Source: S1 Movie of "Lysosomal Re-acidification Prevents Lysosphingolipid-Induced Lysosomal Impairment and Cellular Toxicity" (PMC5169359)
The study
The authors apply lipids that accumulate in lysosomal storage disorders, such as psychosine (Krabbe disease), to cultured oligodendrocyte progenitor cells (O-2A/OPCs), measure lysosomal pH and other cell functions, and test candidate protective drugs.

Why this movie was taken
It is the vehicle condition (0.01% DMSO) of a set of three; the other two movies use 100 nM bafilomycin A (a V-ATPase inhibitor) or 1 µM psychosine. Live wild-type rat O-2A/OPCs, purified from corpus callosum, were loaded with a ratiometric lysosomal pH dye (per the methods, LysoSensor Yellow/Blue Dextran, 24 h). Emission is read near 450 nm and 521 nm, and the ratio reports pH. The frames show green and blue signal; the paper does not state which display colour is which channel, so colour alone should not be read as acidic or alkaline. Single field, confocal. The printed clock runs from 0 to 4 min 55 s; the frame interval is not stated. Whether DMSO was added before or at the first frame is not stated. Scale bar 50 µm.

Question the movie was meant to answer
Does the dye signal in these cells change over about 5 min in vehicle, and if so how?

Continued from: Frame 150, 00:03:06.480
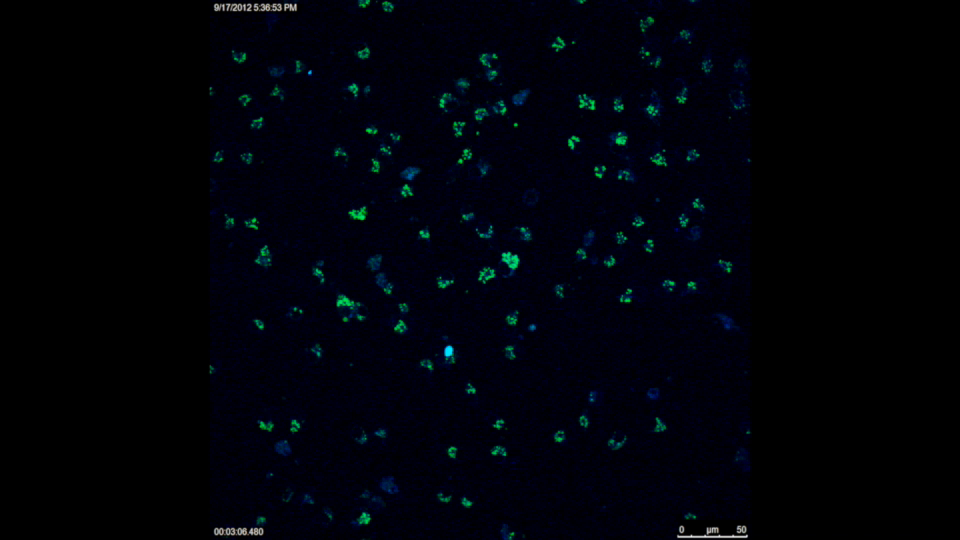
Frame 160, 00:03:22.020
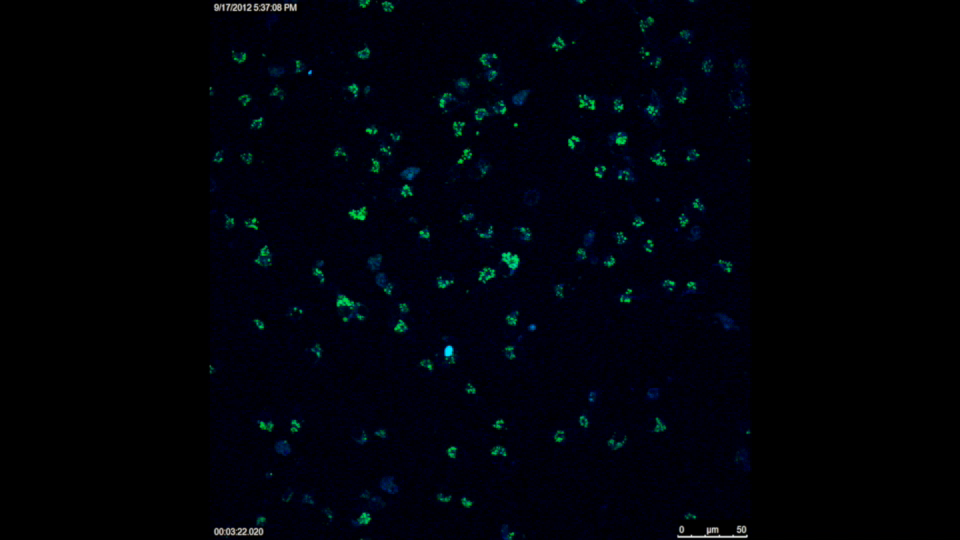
The progenitors' lysosomes hold their place, and their dye signal barely changes in this interval, staying about 18% below the starting dominant-channel level at 202 s. The same channel dominates the puncta, clusters stay beside their nuclei, and no well-loaded cell has turned diffuse. The vehicle baseline is therefore an early fade followed by a near-plateau, with any slow pH drift still needing calibrated ratios to detect.

Inside several clusters, including the open crescent of puncta in a lower-right cell, lysosomes change position slightly while the cluster stays in place. This local rearrangement fits most lysosomes being held near the nucleus, as dynein-driven transport does in many cells, though motors are not visible here and single puncta cannot be matched across 15.5 s.

A faint isolated punctum left of the brightest body, present only in the last sample, is gone, so it probably just crossed the optical section. The small body lost from beside the brightest object has still not clearly returned.

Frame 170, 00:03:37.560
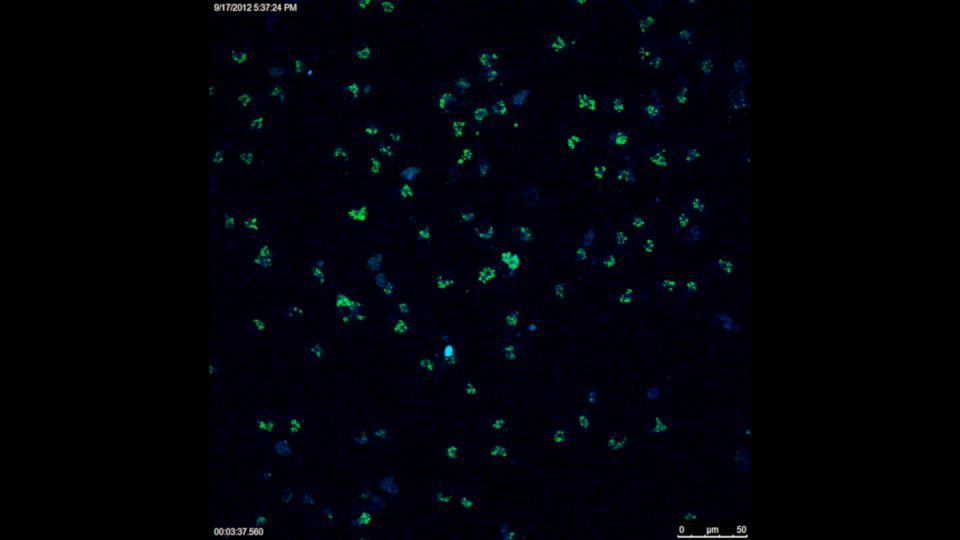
The progenitors' lysosomes again change little, at 218 s about 19% below their starting dominant-channel signal. The same channel dominates the puncta, nearly every cluster keeps its place and outline, and no well-loaded cell has turned diffuse, so there is still no sign of widespread dye leakage or a large shared pH shift.

A tiny isolated body near the lower-left edge carries one sharp dominant-channel punctum beside a small second-channel haze, and both persist here. Such an object may be a cell fragment holding one loaded lysosome.

Several punctate cells also carry a faint second-channel haze around their dark centres. If that channel is the one near 450 nm, NAD(P)H autofluorescence could contribute. Lysosomal dye would then be fading over a steadier background, and this alone would tip a cell's overall balance toward the second channel without any pH change.

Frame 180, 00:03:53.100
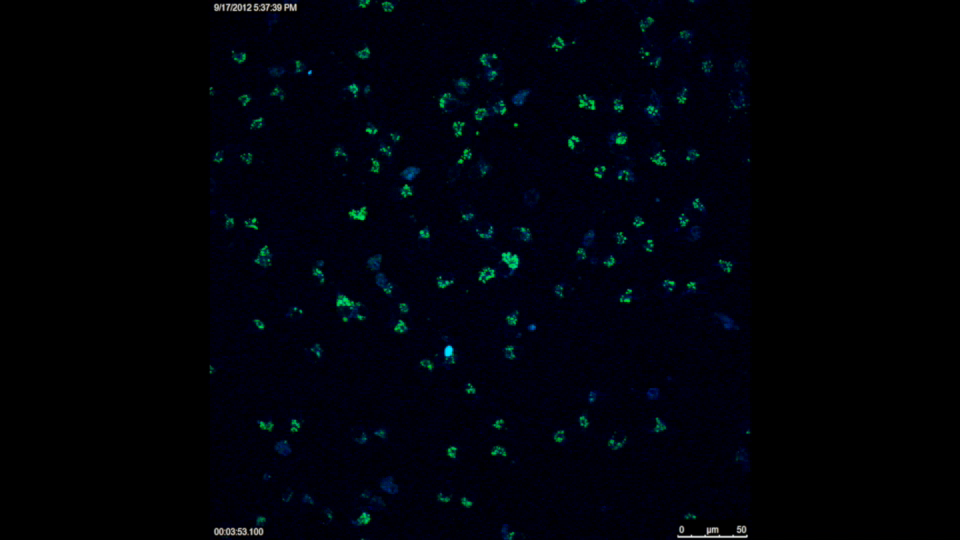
The progenitors do not visibly change their shared state between 218 and 233 s. Their loaded clusters stay about 20% below the starting dominant-channel signal, keep the same dominant channel, and remain beside their nuclei, and no well-loaded cell has turned diffuse. The vehicle baseline still lacks any sign of a large pH shift or widespread leakage.

Puncta change slightly within a few clusters, such as the small star-shaped cluster left of the brightest body. Lysosomes can travel micrometres in the 15.5 s between samples, so individual puncta cannot be matched and only local rearrangement is supported.

The tiny isolated body near the lower-left edge now dims in its sharp dominant-channel punctum while its second-channel haze persists. The punctum has probably tilted out of best focus; so small an object cannot report pH by eye. The small body lost from beside the brightest object has not clearly returned.

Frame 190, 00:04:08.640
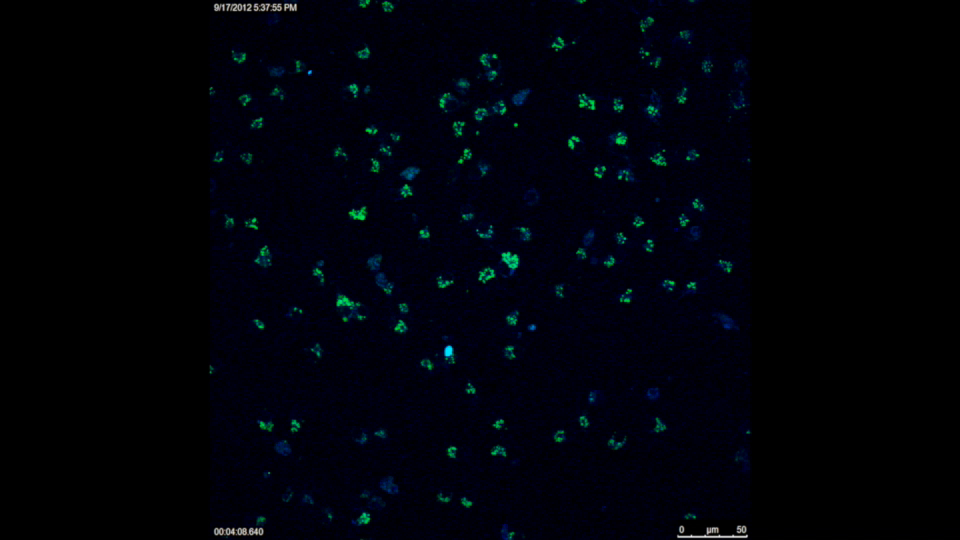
The progenitors' lysosomes still show the same state at 249 s: the same channel dominates their puncta, clusters remain beside their nuclei, and no well-loaded cell has turned diffuse. The typical cluster is about a fifth dimmer than at the start in that channel, and brightly and dimly loaded cells have lost about the same fraction. That is expected if brightness mainly reflects how much dextran each cell took up during the 24 h load and if the loss acts on the dye itself, as bleaching would. A rise in pH need not spare or favour bright cells either, so this does not decide the cause.

The changes are local and small. Of two isolated puncta near the upper-central clusters, one dims slightly, within its earlier fluctuation, while the other stays bright. A dim cell just below them, which had lost about half its dominant-channel signal over the first two to three minutes, is now steady, with more of the second channel relative to its few puncta. The tiny body near the lower-left edge regains its sharp punctum, as an object turning through focus would.

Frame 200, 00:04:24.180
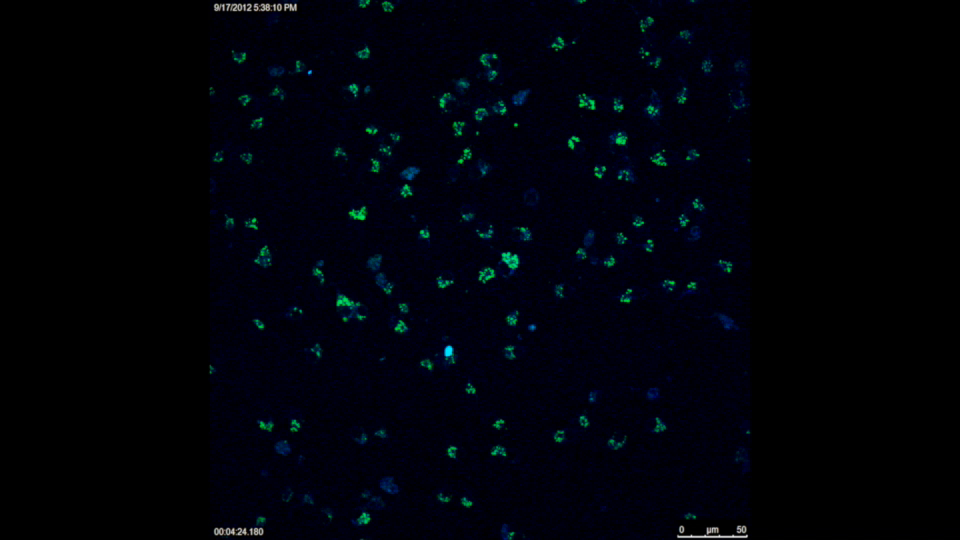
The progenitors' lysosomes show no further shared change at 264 s: the same channel dominates their puncta, clusters stay beside their nuclei with only slight internal rearrangement, and no well-loaded cell has turned diffuse. The dominant-channel signal stays on its plateau about a fifth below the start. A steady signal does not prove that pump and leak match exactly. In macrophages, lysosomal contents buffer tens of millimoles of protons per litre per pH unit, so a modest imbalance would move pH slowly and could be missed here.

The visible changes are in isolated objects. The tiny body near the lower-left edge loses its compact spot, leaving a dim haze, while a faint streak appears to the left of the brightest body, where the previous sample showed none. Both are probably loose fragments crossing the thin optical section. The streak lies close to the line along which the small body lost earlier had been drifting, at about the distance its speed predicts, so it may be that body coming back into focus; the match is plausible but not proven.

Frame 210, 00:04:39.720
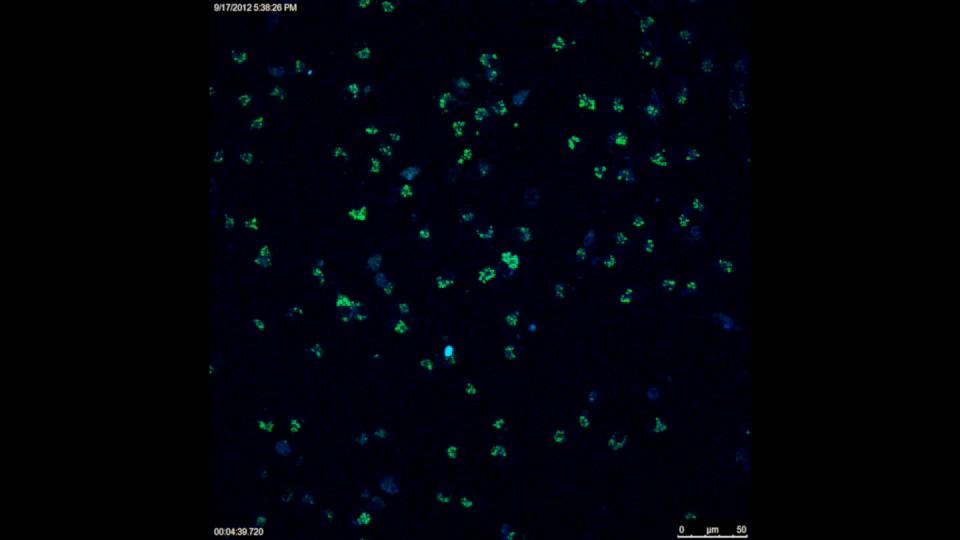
The progenitors' lysosomes hold their plateau to 280 s: the same channel dominates the puncta, clusters stay beside their nuclei with only slight internal changes, and no well-loaded cell has turned diffuse. Vehicle therefore still shows no large pH shift or dye leakage. The signal does remain about a fifth below its start in the dominant channel, nearly all of it lost in the first two to three minutes.

The clearest change is again outside the loaded cells. The faint streak left of the brightest body is replaced by a compact speck 3–4 µm farther away, with relatively more of the dominant channel. If these are the same object, it is probably a free fragment: Brownian motion alone would carry a particle about 2 µm wide several micrometres in 15 s, without motors or medium flow. It could equally be a second fragment entering the optical section. Either way, its altered channel balance cannot be read as a pH change, because its orientation and depth may have changed and the two emissions may not have been sampled together. The tiny body near the lower-left edge is partly back, so its spot had moved out of focus rather than released its dye.

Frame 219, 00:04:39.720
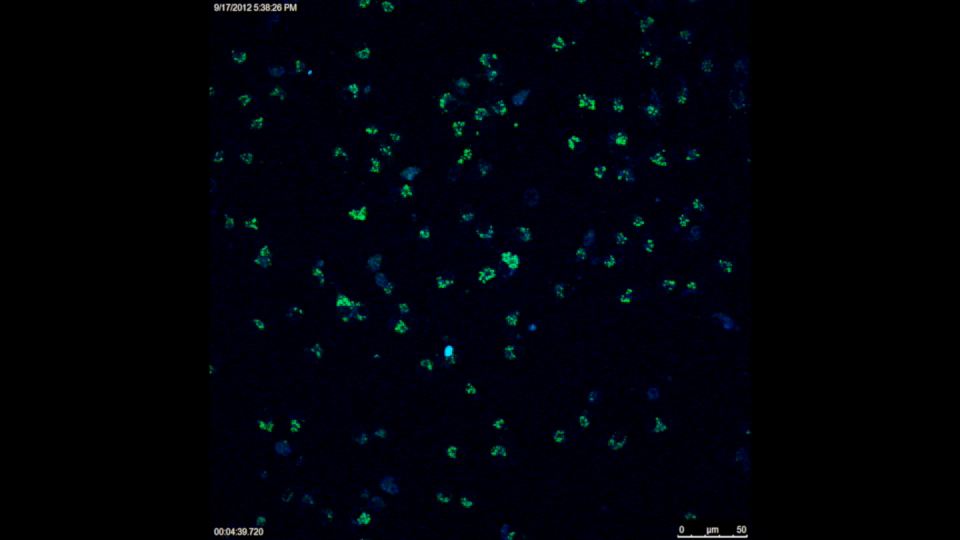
The progenitors have not been sampled again: the clock still reads 280 s, and every punctum, down to the loose speck left of the brightest body, is exactly where it was. Live lysosomes and a free fragment had shifted at least slightly in each earlier 15.5 s step, so this is the same confocal exposure held on screen, not a moment when transport stopped.

The stillness therefore says nothing new about proton pumping, leak or dye retention. The vehicle result remains as it stood at 280 s: an early shared dimming that has levelled off, no loaded cell visibly turning diffuse, and no large pH shift, with a small one still undetectable without calibrated ratios.

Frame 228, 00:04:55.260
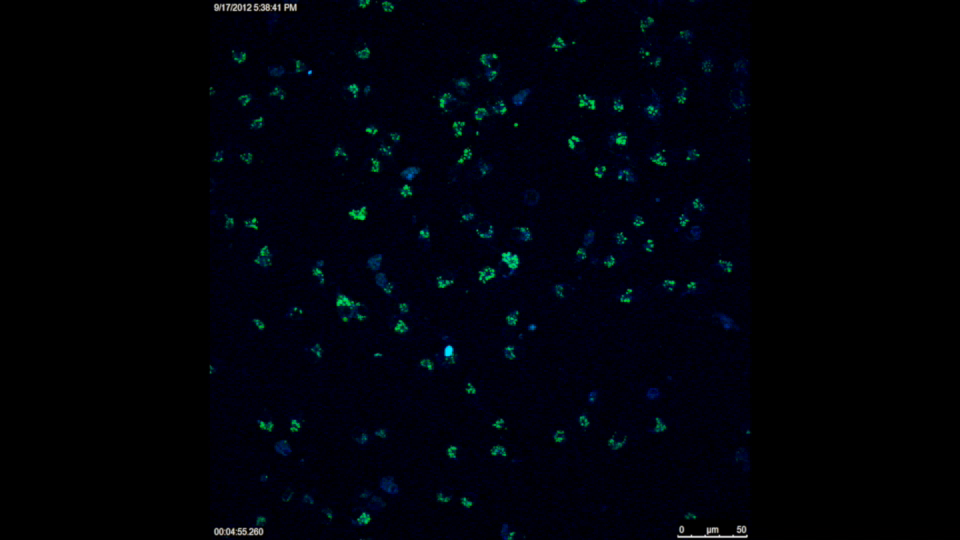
The progenitors finish at 295 s with their lysosomes where they began but dimmer. The same channel dominates the puncta, clusters remain beside their nuclei, and no well-loaded cell has turned diffuse. Yet every loaded cluster has lost dominant-channel signal, typically about 20%, while the second channel ends within a few per cent of its start. So over about 5 min in vehicle the dye signal does change: an early, decelerating fade shared by the whole field, without dye release. Within the brightest puncta the balance between channels hardly moves, which favours bleaching or focus over a pH shift, though a small alkaline drift cannot be excluded without calibration. This fade is the background against which bafilomycin or psychosine has to be judged.

The remaining changes are local. The speck left of the brightest body brightens and stretches into a short streak almost in place, so it may be a thin fragment turning, perhaps loosely tethered rather than free as I proposed. The tiny body near the lower-left edge shows its sharp punctum again, so its earlier losses were passages through focus.

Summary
Oligodendrocyte progenitors deliver endocytosed dextran to lysosomes, where V-ATPase proton pumping, counter-ion flux and proton leak normally set an acidic pH for hydrolases. At 0 s most cells held loaded lysosomes clustered beside a probable nucleus; a minority showed diffuse second-channel signal and few puncta. Through 295 s, sampled every 15.5 s, clusters kept their place and dominant channel while puncta rearranged slightly, and no well-loaded cell turned diffuse.

The dye signal was not constant. Every loaded cluster lost dominant-channel signal: typically 4% in the first step, 14% by 78 s and about 20% by 295 s, with the loss slowing throughout. The second channel dipped by up to about 9%, then recovered to within a few per cent. Whole-cell balance therefore moved toward the second channel (displayed ratio about 0.59 to 0.70), but the brightest puncta, with local haze subtracted, stayed almost constant (0.40 to 0.41). Upper-right cells lost most, up to half.

A small body beside the brightest object turned, drifted about 11 µm and vanished by 155 s. That is about 280 µm/h, against a reported maximum of 120–140 µm/h for cultured progenitors (PMC3648797), so it was probably a loose fragment. A streak near its projected path at 264 s may be the same object.

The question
In vehicle, the dye signal does change over about 5 min: it fades early and then nearly levels off across the population, mainly in the dominant channel, without dye release or a switch of dominant channel. Bleaching or settling focus is the likelier cause, because the loss is fastest in the first scans, takes the same fraction from bright and dim cells, and barely alters the balance within puncta. The bafilomycin and psychosine movies fade the same way but further (loaded clusters down about 42% and 53%), so dimming alone is not a drug effect; those fields also began differently, so the sizes should not be compared directly. Bleaching is not proven: this dye showed none in live macrophages under a weak 405 nm beam (PMC12570321). These are display values in a compressed movie without calibration, so a small alkaline drift, the absolute pH and V-ATPase activity cannot be settled. With unstated DMSO timing, a very early response could also be missed.

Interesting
1. *Upper-right cells fade most.* They end near 0.5–0.6 of their starting dominant-channel signal, against about 0.8 elsewhere. The psychosine movie also loses most on that side, and the bafilomycin movie does so in its upper part, which favours uneven focus or illumination over cell-specific alkalinization. Z-stacks, a pH-insensitive dextran and nigericin/monensin-calibrated ratios would separate these.

2. *A diffuse minority persists.* These cells differ from 0 s onward, so the recording did not create them. They lose about 40% of their weak dominant-channel signal while the second stays within about 10%, suggesting two light sources, perhaps dye plus autofluorescence. They may be dying, poorly loaded or another cell type. Unloaded controls, a viability dye and A2B5 or NG2 staining would test this.

3. *Lysosomes stay in perinuclear clusters.* Few labelled puncta lie far from clusters, and rearrangement is local. Dynein-driven retention is plausible, moderately likely at best; rounded cells with short processes could look the same. Membrane and microtubule labels, second-scale imaging and dynein inhibition would distinguish them.

